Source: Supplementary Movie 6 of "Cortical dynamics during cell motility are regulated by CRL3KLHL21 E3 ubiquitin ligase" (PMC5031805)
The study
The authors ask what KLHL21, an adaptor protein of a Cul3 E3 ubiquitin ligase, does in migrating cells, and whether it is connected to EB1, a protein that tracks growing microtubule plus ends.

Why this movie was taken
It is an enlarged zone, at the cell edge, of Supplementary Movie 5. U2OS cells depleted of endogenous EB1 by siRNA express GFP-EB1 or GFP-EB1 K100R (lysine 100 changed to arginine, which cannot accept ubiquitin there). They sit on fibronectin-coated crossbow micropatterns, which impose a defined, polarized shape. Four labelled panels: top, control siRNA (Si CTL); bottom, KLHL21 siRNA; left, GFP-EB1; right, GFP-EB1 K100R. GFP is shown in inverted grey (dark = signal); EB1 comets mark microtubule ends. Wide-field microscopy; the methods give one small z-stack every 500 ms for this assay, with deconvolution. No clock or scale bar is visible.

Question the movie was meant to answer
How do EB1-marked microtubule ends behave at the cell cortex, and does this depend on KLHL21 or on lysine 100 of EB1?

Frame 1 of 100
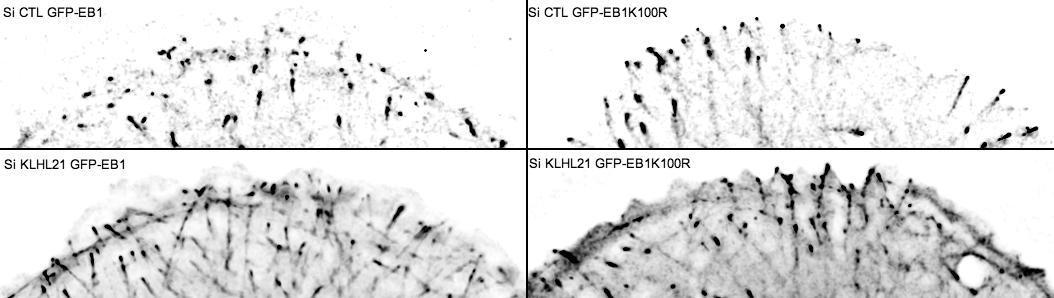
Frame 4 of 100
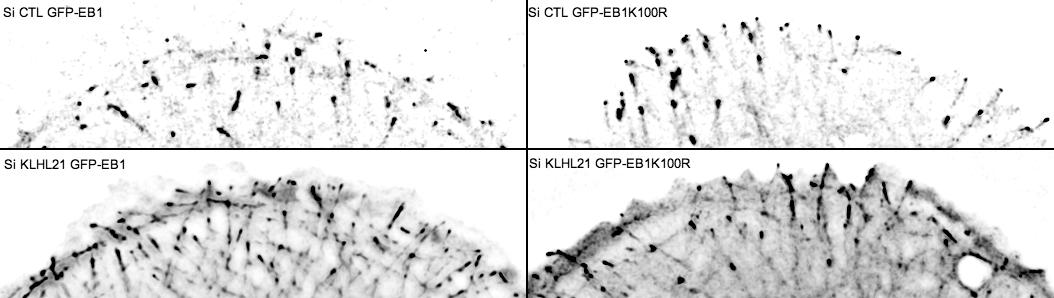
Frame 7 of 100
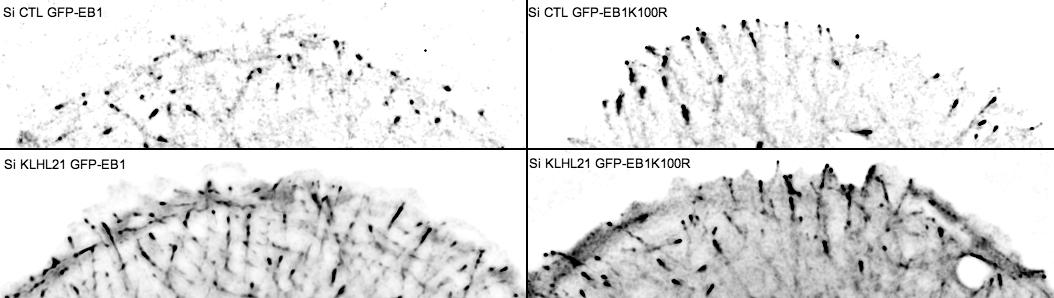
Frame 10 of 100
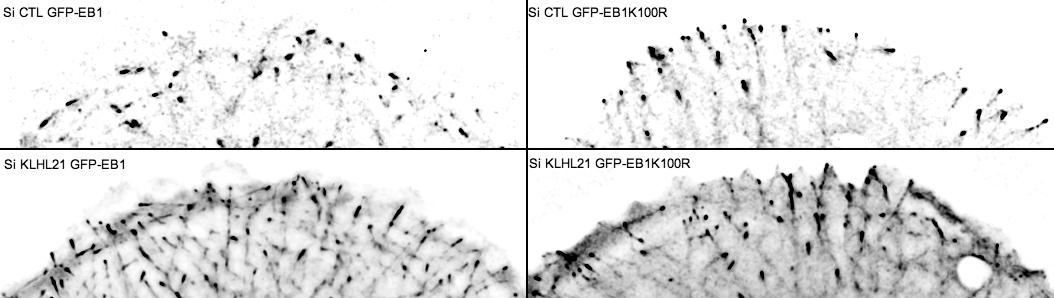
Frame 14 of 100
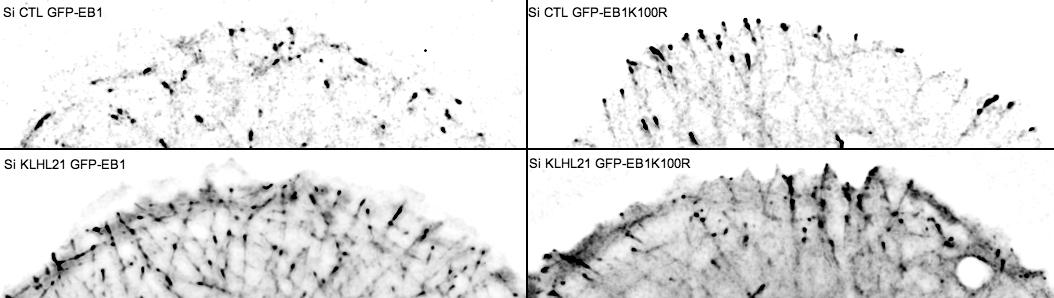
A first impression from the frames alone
Lysine 100 status goes with a switch in how ends meet the cortex: along the edge (GFP-EB1) versus head-on and held (K100R). Seen: in the control GFP-EB1 cell, ends near the edge mostly lie or travel along it (apical line in frames 60-66, shoulders in other intervals). In the control K100R cell, a row of radial tips meets the edge perpendicularly from the first to the last frame. This is a difference in growth geometry as well as dwell time. Established: in HeLa cells, tethering near adhesions by cortical complexes (LL5beta/CLASP/KANK1) favours slow growth perpendicular to the edge, and losing it gives faster, parallel growth (PMC4995097, cited in the summary). Inference: unmodifiable EB1 may resemble an over-engaged cortical tether, with slowly growing rather than stopped ends, so ubiquitination could set the exit step from capture. One cell per condition, so a difference in edge or actin architecture between the two cells could also explain it.

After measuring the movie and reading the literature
Microtubule ends skim one cell's edge, not another's
In one control cell the growing microtubule ends run sideways along the cell border, while in one cell whose EB1 cannot be tagged at lysine 100 they point straight at it and stay, but the paper's only other testable pair of cells does not show this difference.

The proposed switch failed its one independent test. In Movie 8, on convex stretches of the front, ends run parallel to the edge in 17% of tracks with GFP-EB1 and 15% with K100R. Edge-running is thus seen at the front in 1 of 2 GFP-EB1 cells and 0 of 2 control K100R cells.

What is seen. In the two cells named by the first reader, the contrast is real and strong. In Movie 5, which shows the whole of the same cells, 56% of moving ends within 1 um of the front go parallel to the edge with GFP-EB1 (293 tracks) and 12% with K100R (219 tracks). It lasts all movie, survives a tracking-free measure, a stricter threshold and matching for local curvature, and is confined to the outer couple of microns. Kymographs along the edge show oblique lines at about 0.2 um/s in the GFP-EB1 control and standing lines in K100R. Ends also stay longer in K100R, median 12 against 8 s, though the lasting row is partly new ends arriving at old sites. Movie 5's clock reads 2 s per frame.

What is untested. The cause. Movies 5 and 6 carry no actin or adhesion label. The K100R cell is smaller with a rougher outline of tips, and K100R ends do run along concave sides (85%), so K100R does not forbid edge-running. But curvature alone does not explain Movie 5, and at the front of Movie 8 ends were not aligned with local actin. The siKLHL21 cells do not settle it: their edge kymographs stand still like K100R, which favours a KLHL21/K100 effect, but their track angles cannot be told from shuffled frames.

The tether analogy is not supported. Intact KANK1/talin gives perpendicular and strongly slowed ends (PMC4995097); here slowing toward the edge is about 1.6-fold in both cells.

What the paper says. It reports longer stays in K100R and KLHL21-depleted cells and counted sliding ends as oblique lines, without plotting them. A cartoon in Fig. 6f draws an end running along the cortex. The plotted bars add to about 78% in the control and 89-94% elsewhere; if the rest is sliding, a guess, sliding falls when KLHL21 or lysine 100 is lost. That leaves a modest possibility, which one or two cells per condition cannot decide.

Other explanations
1. A true effect of KLHL21/K100 on sliding versus staying (about 30%). For: 3-against-1 edge kymographs; 2 of 2 control K100R cells are head-on at convex fronts; the paper's stays >6 s rise from about 6% to 28% (500 events, at least 10 cells per condition). If the part of that graph not shown is sliding (my guess; not stated), it falls from about 22% to 11% in K100R and 6% in both siKLHL21 conditions. Against: Movie 8 GFP-EB1 cell is head-on too; the siKLHL21 panels have strong fixed lattice and ruffle signal, and their track angles are not separable from shuffled data. Missing test: many cells per condition; not possible with these files.
2. Over-engaged CLASP/LL5beta/KANK1-type tether in K100R (about 5%). It predicts extra slowing at the margin. Radial slowing from 4-7 um to the outer 1 um is about 1.6-fold in both cells (0.212 to 0.133; 0.161 to 0.100 um/s); the K100R cell is slower everywhere in Movie 5 and faster in Movie 8 (0.55 vs 0.30 um/s). No marker of the complex is imaged.
3. Tracking or display artefact for the two named cells (<5%). No duplicate frames, saturated pixels 0.1-0.2%, fewer tracks when shuffled, threshold-insensitive, tracking-free measure agrees. Chance links remain (front moving tracks, shuffled/real 185/1274 and 284/902).

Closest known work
PMC5031805 (source; opened): same cells, longer stays, sliding counted but not plotted, edge-running drawn in a cartoon; no angle. PMC4995097 (opened, passages): nearest in kind; in HeLa cells intact KANK1/talin gives ends at 60-80 deg to the edge, about 2.5-fold slower at the margin, and mutants give faster, oblique or parallel growth, in 7-8 cells per condition. Different perturbation and cell line, and here no extra slowing. PMC1971230 (EB3 at the cortex; search result only). My searches found no other paper on EB1 K100 or KLHL21 and growth angle. Left as new: only the measured angle and lateral speed in one pair of cells.

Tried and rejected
Low-threshold tracking gave too many chance links (1159 of 3674 and more), so threshold and edge band were tightened. My first argument that siKLHL21 K100R ends are more parallel than siKLHL21 EB1 ends (43% vs 22%) is withdrawn: shuffled data give 40%. 'Movie 8 is slightly opposite' is also withdrawn: the K100R excess sits on its concave arc, and convex stretches are equal. Local curvature as the sole cause is rejected for Movie 5. Movie 8 sampled at 2 s was not used: many chance links (38 of 94; 98 of 113), and kymograph lateral speeds were close to shuffled. HeLa Movies 9 and 11 and Movie 7 gave no usable edge geometry.

